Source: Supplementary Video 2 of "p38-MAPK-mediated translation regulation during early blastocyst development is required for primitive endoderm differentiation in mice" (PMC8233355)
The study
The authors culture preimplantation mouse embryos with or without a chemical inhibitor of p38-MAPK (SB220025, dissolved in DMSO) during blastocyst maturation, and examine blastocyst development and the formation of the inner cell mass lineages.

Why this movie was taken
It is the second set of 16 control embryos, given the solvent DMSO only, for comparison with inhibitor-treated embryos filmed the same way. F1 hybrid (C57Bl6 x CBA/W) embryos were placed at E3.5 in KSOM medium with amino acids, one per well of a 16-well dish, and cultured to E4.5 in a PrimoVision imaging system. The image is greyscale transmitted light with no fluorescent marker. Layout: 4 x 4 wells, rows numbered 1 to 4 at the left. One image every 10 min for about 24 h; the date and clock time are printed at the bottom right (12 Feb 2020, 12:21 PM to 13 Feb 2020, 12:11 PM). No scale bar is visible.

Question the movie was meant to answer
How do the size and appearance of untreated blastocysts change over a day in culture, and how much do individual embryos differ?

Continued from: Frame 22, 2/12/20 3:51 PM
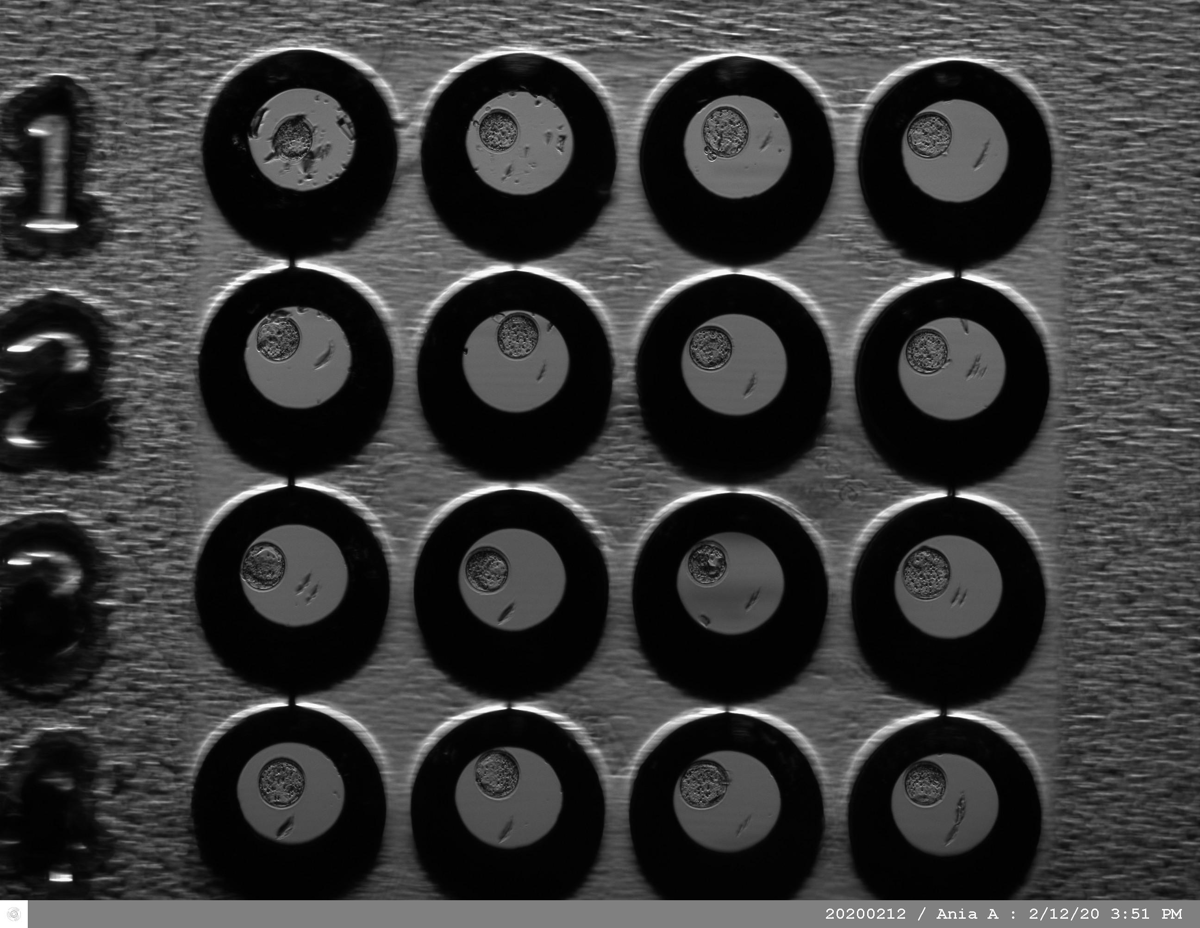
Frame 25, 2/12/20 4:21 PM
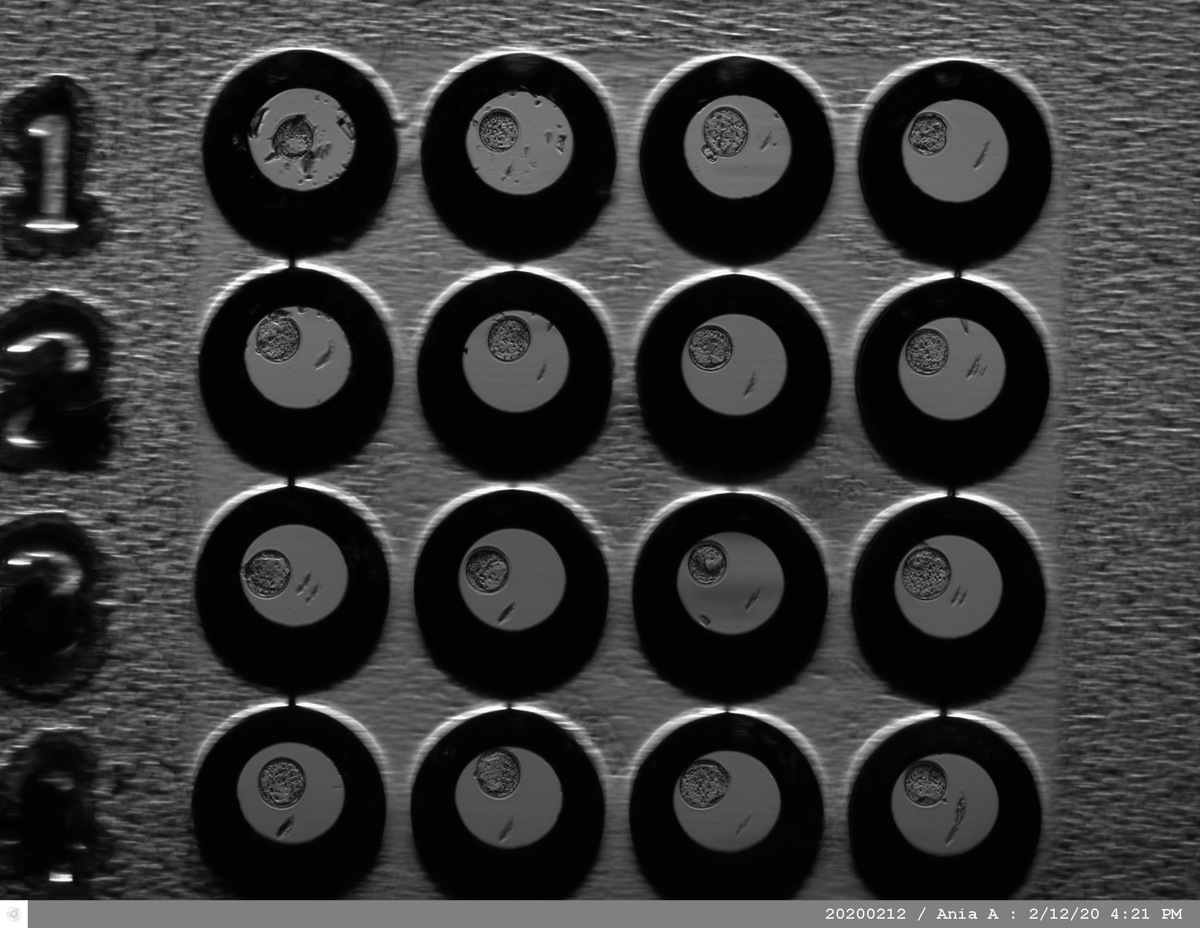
The fourth embryo in row 1 collapses: between 4:01 and 4:11 PM its outline narrows by about a tenth, its wall becomes wrinkled and a gap opens around it inside the zona. Its small edge tag disappears at the same time. Blastocoel fluid escaping through a leak, or a contraction of the trophectoderm, would do this; the movie cannot separate them. The embryo is still drawn in at 4:21 PM.

Meanwhile other embryos push material out. The bleb on the third embryo in row 1 enlarges again at 4:11 PM and persists. The fourth embryo in row 4 extends a thin stalk from 4:01 PM, and small bumps form on the second embryo of row 4 and the first of row 2, each too small to identify alone. On the first embryo in row 3, a dark bulge lies against the well wall as the embryo moves, and may be a hernia.

The third embryo in row 3 begins to refill, its pale area becoming round and clear again. The second embryo in row 2 drifts along its well, probably passively. No embryo has escaped.

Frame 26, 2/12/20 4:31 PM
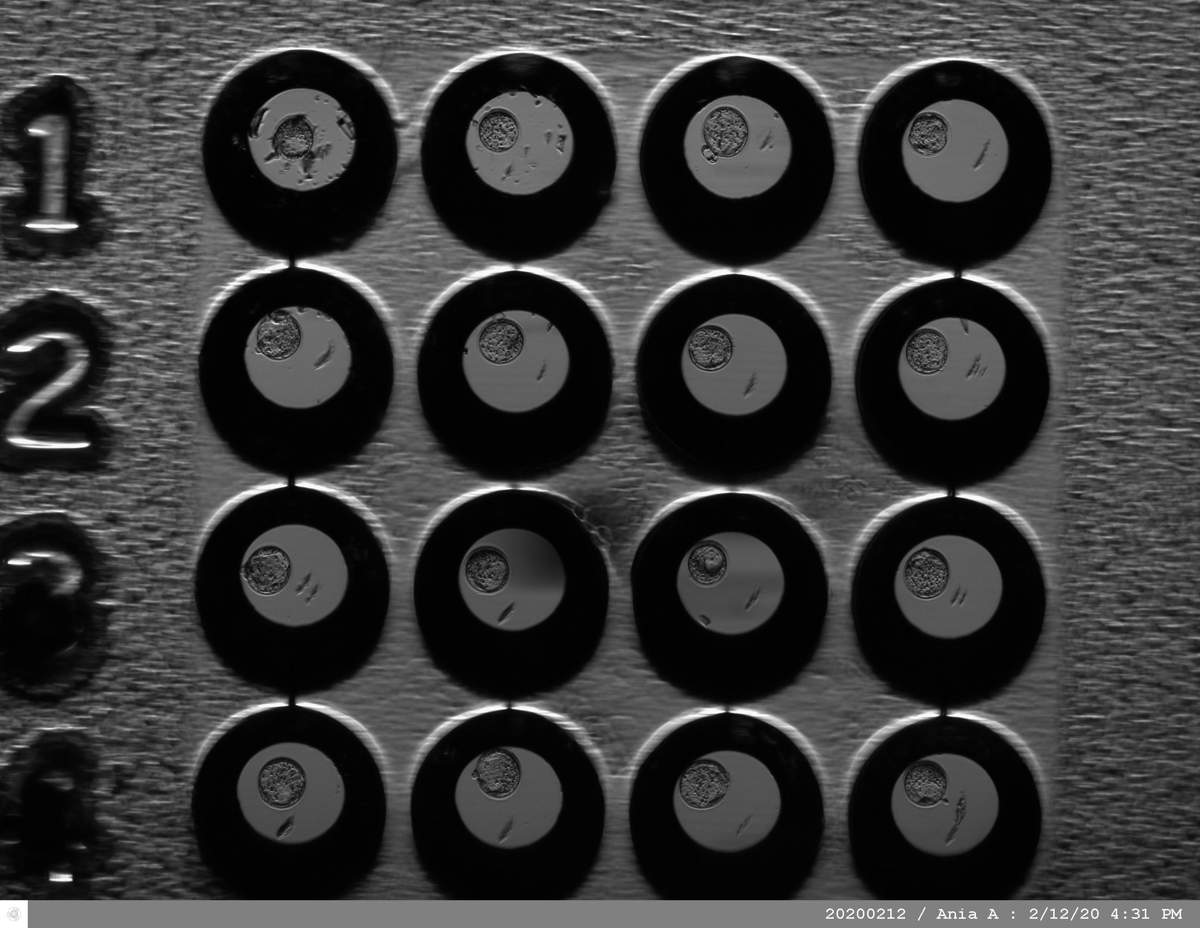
The collapsed fourth embryo in row 1 stays drawn in from its zona with a wrinkled outline, so its trophectoderm has not measurably refilled the cavity in these ten minutes. That fits slow pumping after a fast loss. The fourth embryo in row 3 also narrows a little, by a few percent, perhaps through a small contraction or leak. The other embryos keep their size, and none escapes.

The third embryo in row 1 keeps its bleb at about the same size while its cell mass nearly fills the zona. Persistence favours an attached structure, such as trophectoderm held in a narrow opening, over passing debris. The bumps on the first embryo in row 2 and the second in row 4, and the stalk on the fourth in row 4, are all still in place, which makes it likelier that several zonae have been breached at fine points.

The second embryo in row 2 drifts a little farther, probably passively. The third in row 3 still shows a rounded pale area within its small cell mass. The shading in row 3 is optical and says nothing about the embryos.

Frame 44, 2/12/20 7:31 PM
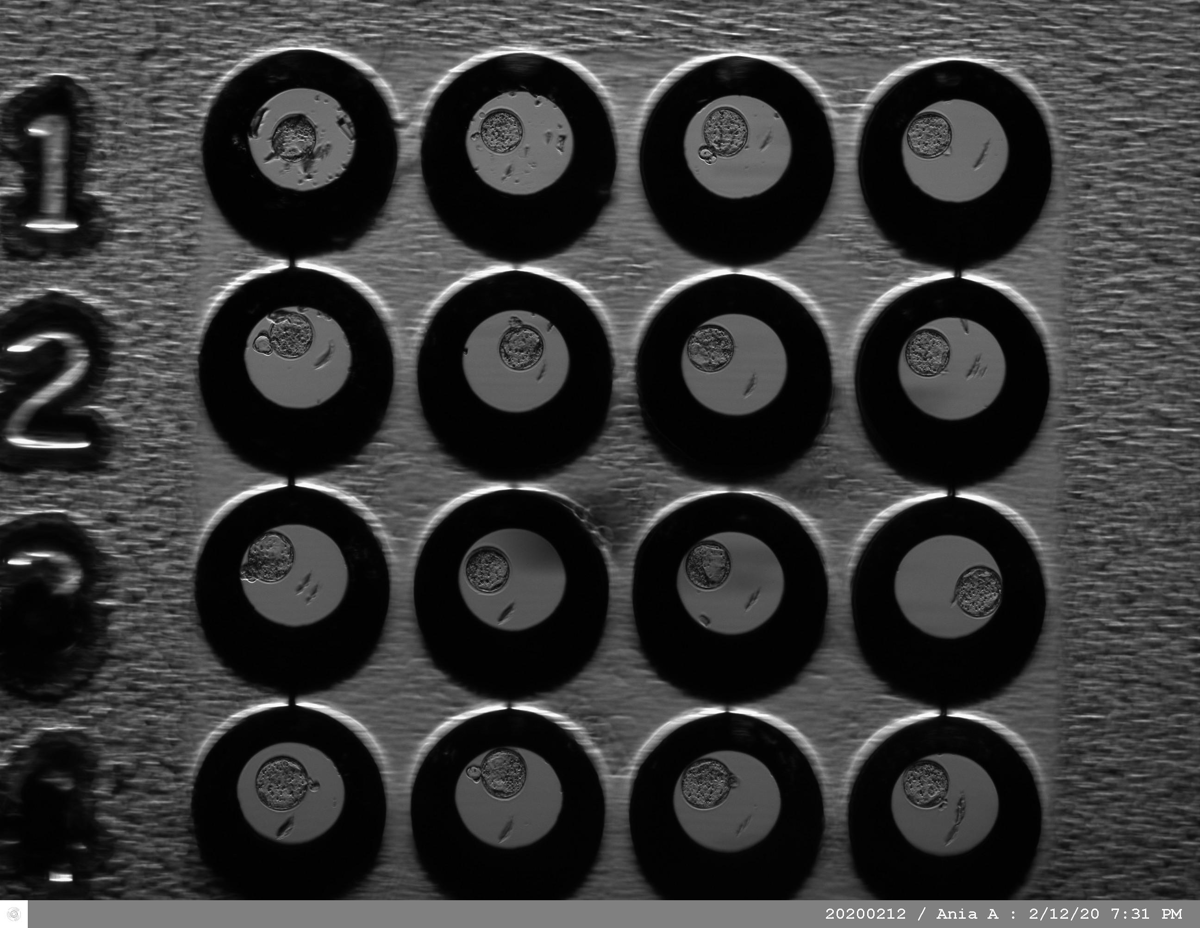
Most embryos now herniate through small openings, and the hernias already inflate and deflate. The first embryo in row 2 turns its bump into a lobed cluster by 4:51 PM, balloons it at 5:41 PM, loses it within ten minutes, then inflates a smooth vesicle from 6:41 PM. The second embryo in row 4 carries a rounded vesicle from 4:51 PM, and the first in row 4 gains a bud at about 5:51 PM. The fourth in row 4 draws its stalk out until 6:31 PM, and the stalk recoils into a short knob by 6:41 PM. Cavity pressure forcing trophectoderm outward, with leakage emptying it again, would do this. In other work, trophectoderm proteases help weaken the zona, but this movie cannot separate that from pressure.

Expansion continues: the typical outline is now about 19% wider than at the start. The third embryo in row 3 enlarges its pale cavity and fills more of its zona, and the collapsed fourth in row 1 has re-expanded, so both collapses were reversible.

The fourth in row 3 shows a dark conical bulge from about 4:51 PM that is gone by 6:21 PM, just before the embryo drifts across its well. It may have been a brief hernia that retracted. No embryo has escaped.

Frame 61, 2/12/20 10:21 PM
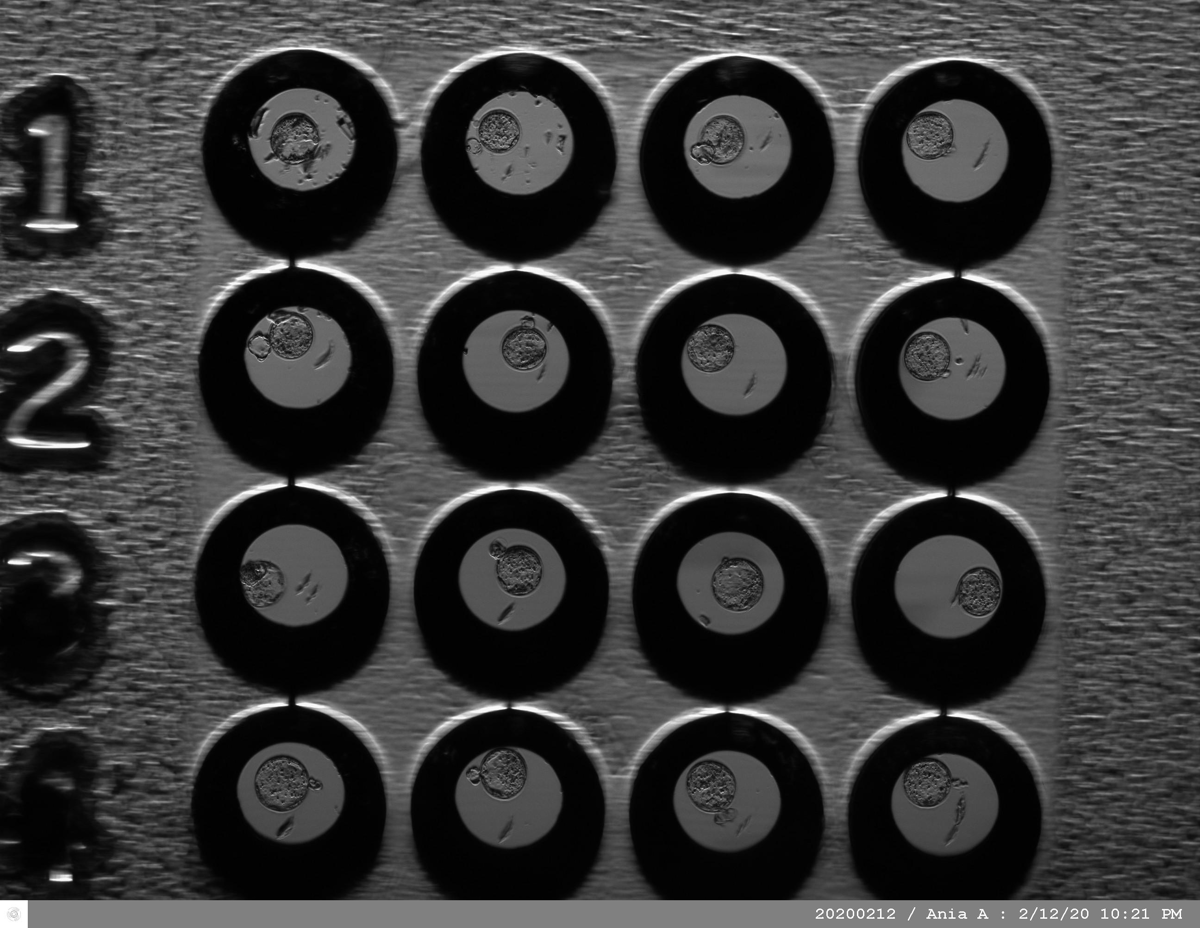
The fourth embryo in row 3 collapses inside its zona: between 8:11 and 8:21 PM the cell mass shrinks and leaves the zona standing as an empty ring around it. It refills slowly and nearly closes the gap by 10:21 PM, about two hours for what was lost in ten minutes. A sudden leak, followed by resealing and renewed sodium-driven pumping, would give this asymmetry.

Hernias keep cycling in the same way. The third embryo in row 1 inflates a large vesicle from about 8 PM, and it shrinks abruptly at 9:31 PM before refilling. The hernia on the second in row 4 balloons at 8:11 PM and is small ten minutes later. The first in row 2 loses its vesicle at 9:21 PM and regains it by 9:51 PM. Deflation and refilling explain these changes better than cells moving in.

More embryos herniate: the fourth in row 2 by about 9:11 PM and the second in row 3 by 9:31 PM, while the protrusion on the third in row 4 becomes larger and lobed and the bead on the second in row 1 becomes a vesicle. The third embryo in row 3 moves abruptly at 8:31 PM, widens by about an eighth and gains a small edge bump. No embryo has escaped.

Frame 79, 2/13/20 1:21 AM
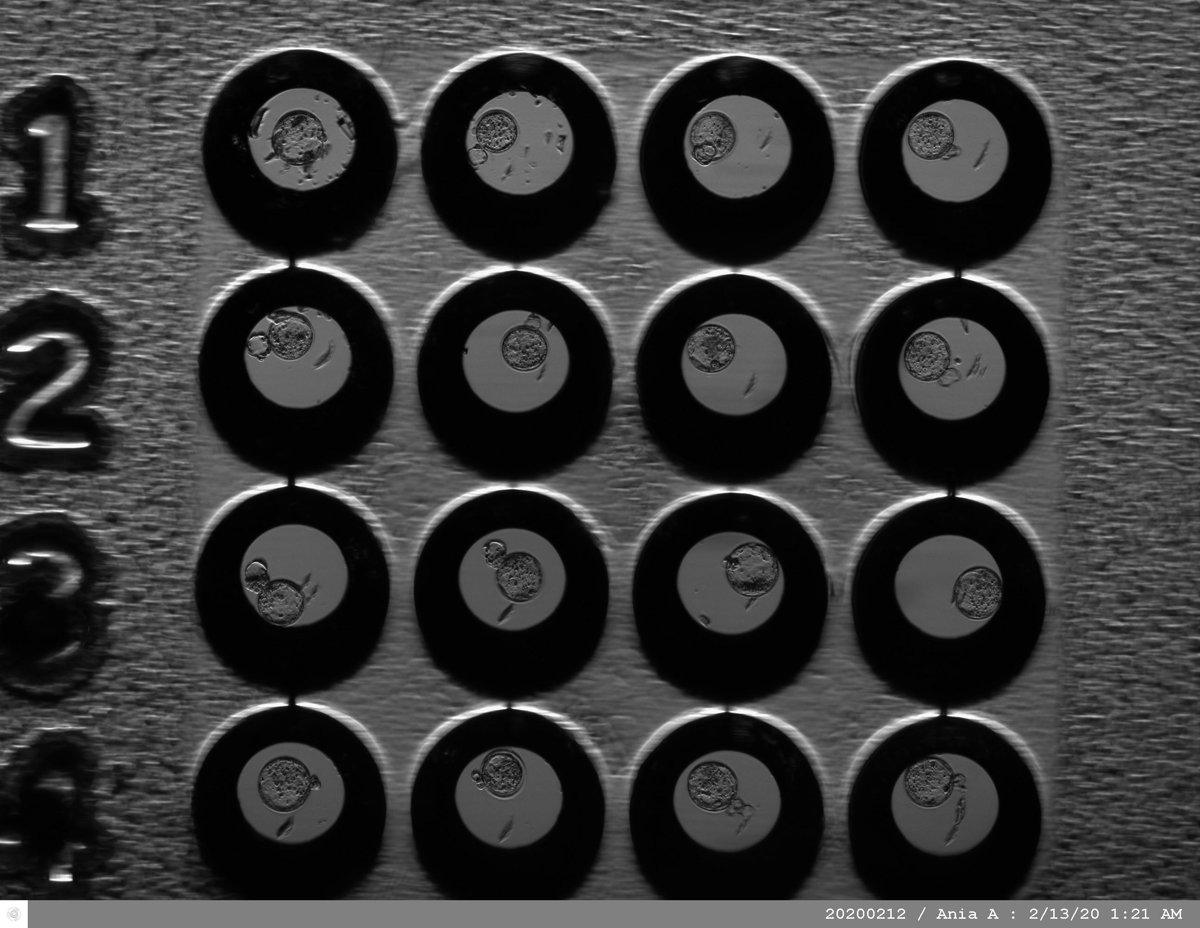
Fluid now drains from embryo and hernia together in at least one case. The second embryo of row 4 inflates its hernia into a broad vesicle until 12:21 AM, loses most of it by 12:41 AM, and at 12:51 AM its main cell mass draws away from the zona, leaving a gap that is still partly open at 1:21 AM. A shared leak would empty both, although a contraction could also drive this. The hernia on the third embryo in row 1 likewise shrinks sharply at 12:51 AM, when the embryo also shifts in its well, and starts to refill by 1:21 AM.

Elsewhere the hernia alone changes. In the second embryo of row 3 it balloons into a thin-walled vesicle by 10:51 PM, shrinks within half an hour and enlarges again by 1:21 AM. The vesicle on the fourth embryo of row 2 grows, with brief dips. The third of row 4 lengthens its protrusion into a chain of vesicles, so more material is probably pushed out.

The first embryo of row 3 carries a large vesicle outside its zona. The third embryo of row 2 shows no protrusion; a smoother area within it is probably blastocoel. Outlines no longer widen in most embryos, so herniation may now take up the added fluid. No embryo has escaped.

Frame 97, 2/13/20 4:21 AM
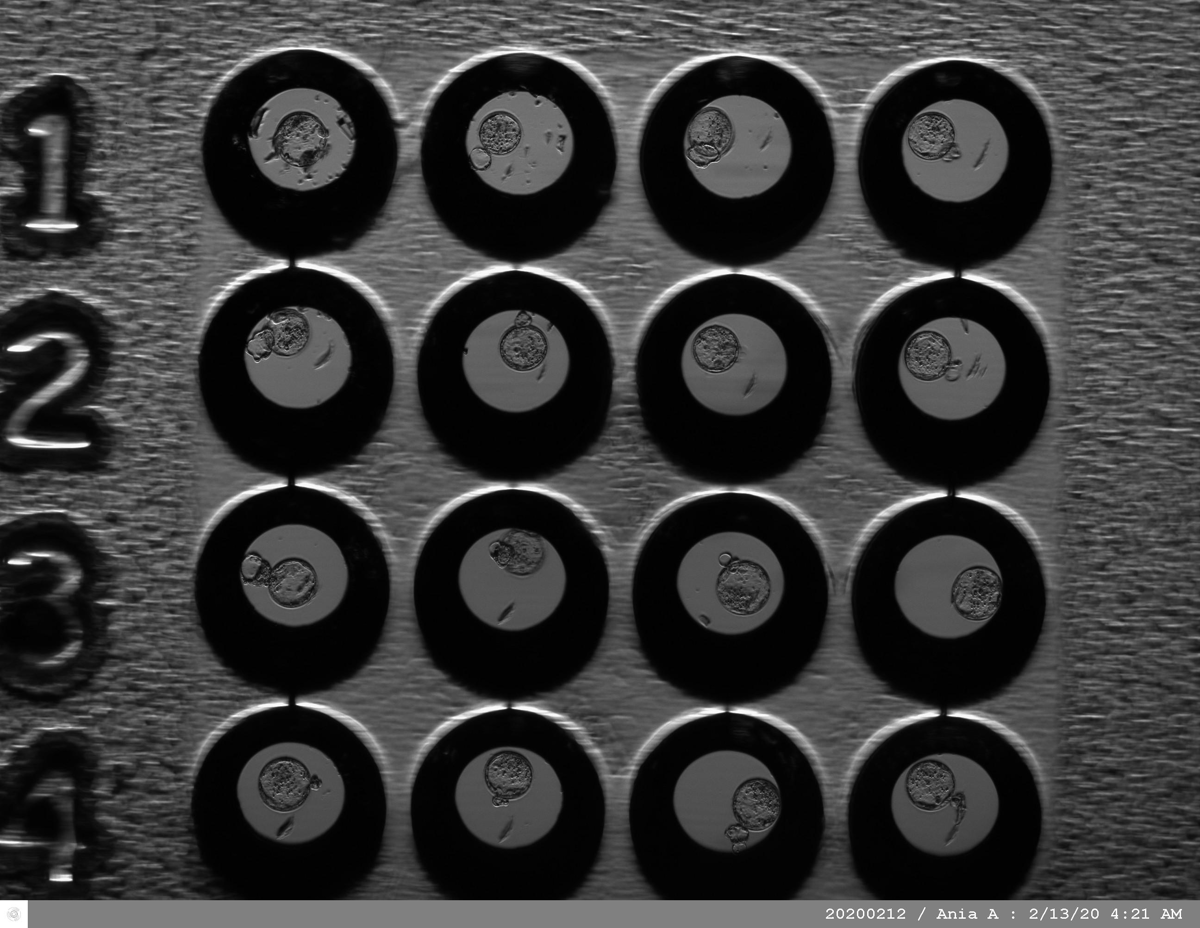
Embryos and hernias keep losing fluid suddenly and regaining it slowly. The main body of the first embryo in row 4 shrinks at 2:51 AM, opening a thin gap beneath its zona, and fills it again over about an hour. The second of row 4, collapsed earlier, refills its zona and then re-inflates its hernia until 3:51 AM; the hernia drops within ten minutes. The vesicle on the first of row 2 shrinks to a knot by 2:21 AM and is large again by 3:01 AM, and that on the second of row 1 empties at 2:51 AM and is round again by 3:21 AM. Similar outside collapses are common in other mouse blastocysts that hatch in a figure-eight (PMC5383253).

The first embryo of row 3 and its vesicle shift together across the well, joined by a constricted neck, and the vesicle enlarges. That shared movement supports an attached trophectoderm hernia over loose debris. The third embryo of row 3, among the largest, pushes out a distinct round vesicle by about 2:11 AM.

The third in row 4 swings its hernia around and crosses its well between 3:41 and 4:11 AM. The third of row 2 shows only a faint, out-of-focus bulge, probably an early hernia, and the fourth of row 3 shows none. No embryo has escaped.

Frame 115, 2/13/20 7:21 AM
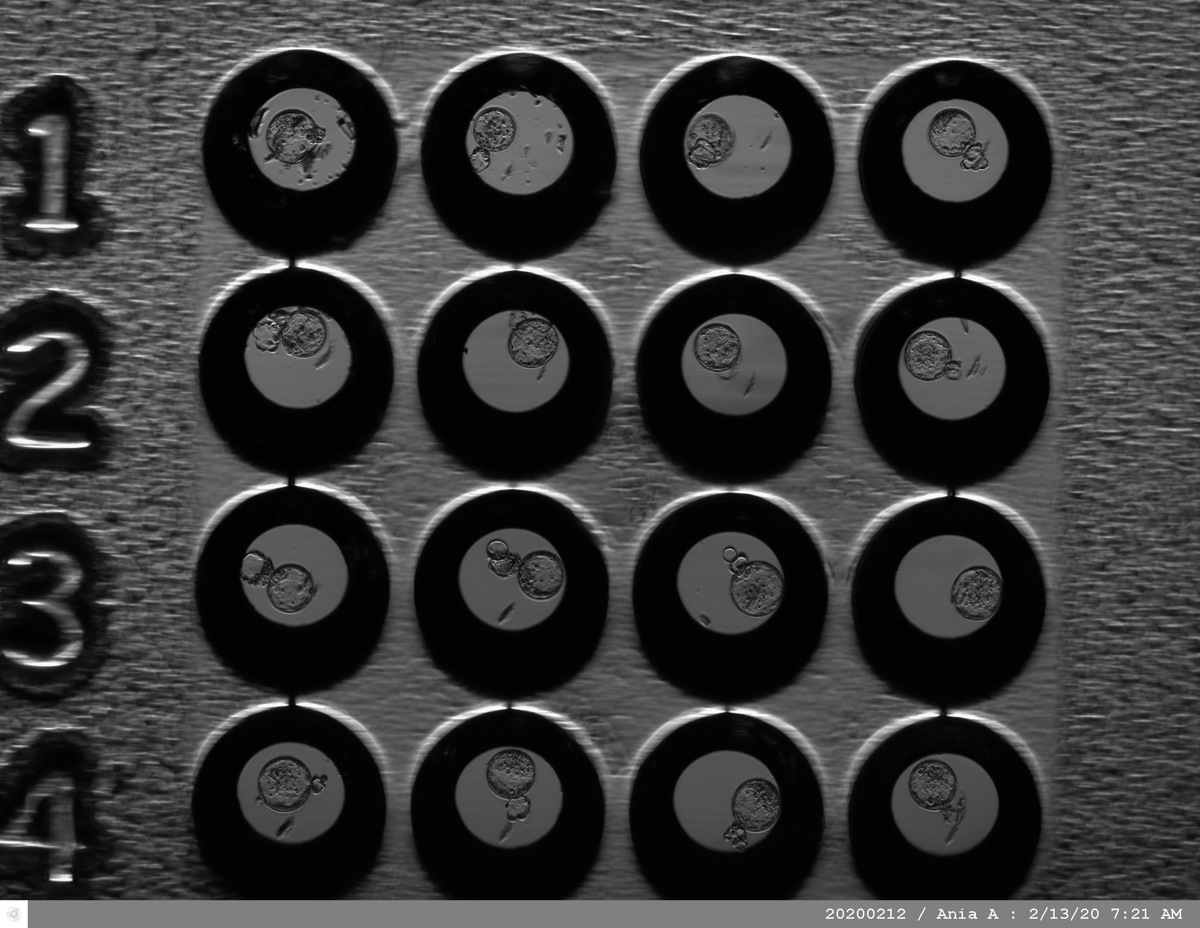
Hernias keep enlarging and collapsing through openings too narrow for release. The second embryo of row 4 inflates its hernia by 5:01 AM, loses it within ten minutes, then refills it from about 6:01 AM into a broad lobed vesicle that stays out. The hernias on the second and third embryos of row 1 both collapse at about 5:11 AM and refill over the next one to two hours. As these hernias empty, their embryos also shift, so a swollen hernia pressing on the well may help to position the embryo, though that is a guess.

The fourth embryo of row 4 collapses inside its zona at 5:11 AM, leaving a clear gap, and closes it gradually by about 6:30 AM. In the first embryo of row 1, where debris hid the edge, a clear vesicle stands out from 5:31 AM and collapses at 6:51 AM.

The fourth in row 1 swells its hernia by 6:21 AM and then turns, showing a folded, lobed hernia and a smooth blastocoel with the denser cell mass at one side. The third in row 3 carries a chain of two lobes. The second of row 3 separates visibly from its hernia only at the end, as it moves. The first in row 4 gains a tiny bump away from its hernia. The third in row 2 keeps a faint bulge, the fourth in row 3 shows none, and no embryo has escaped.

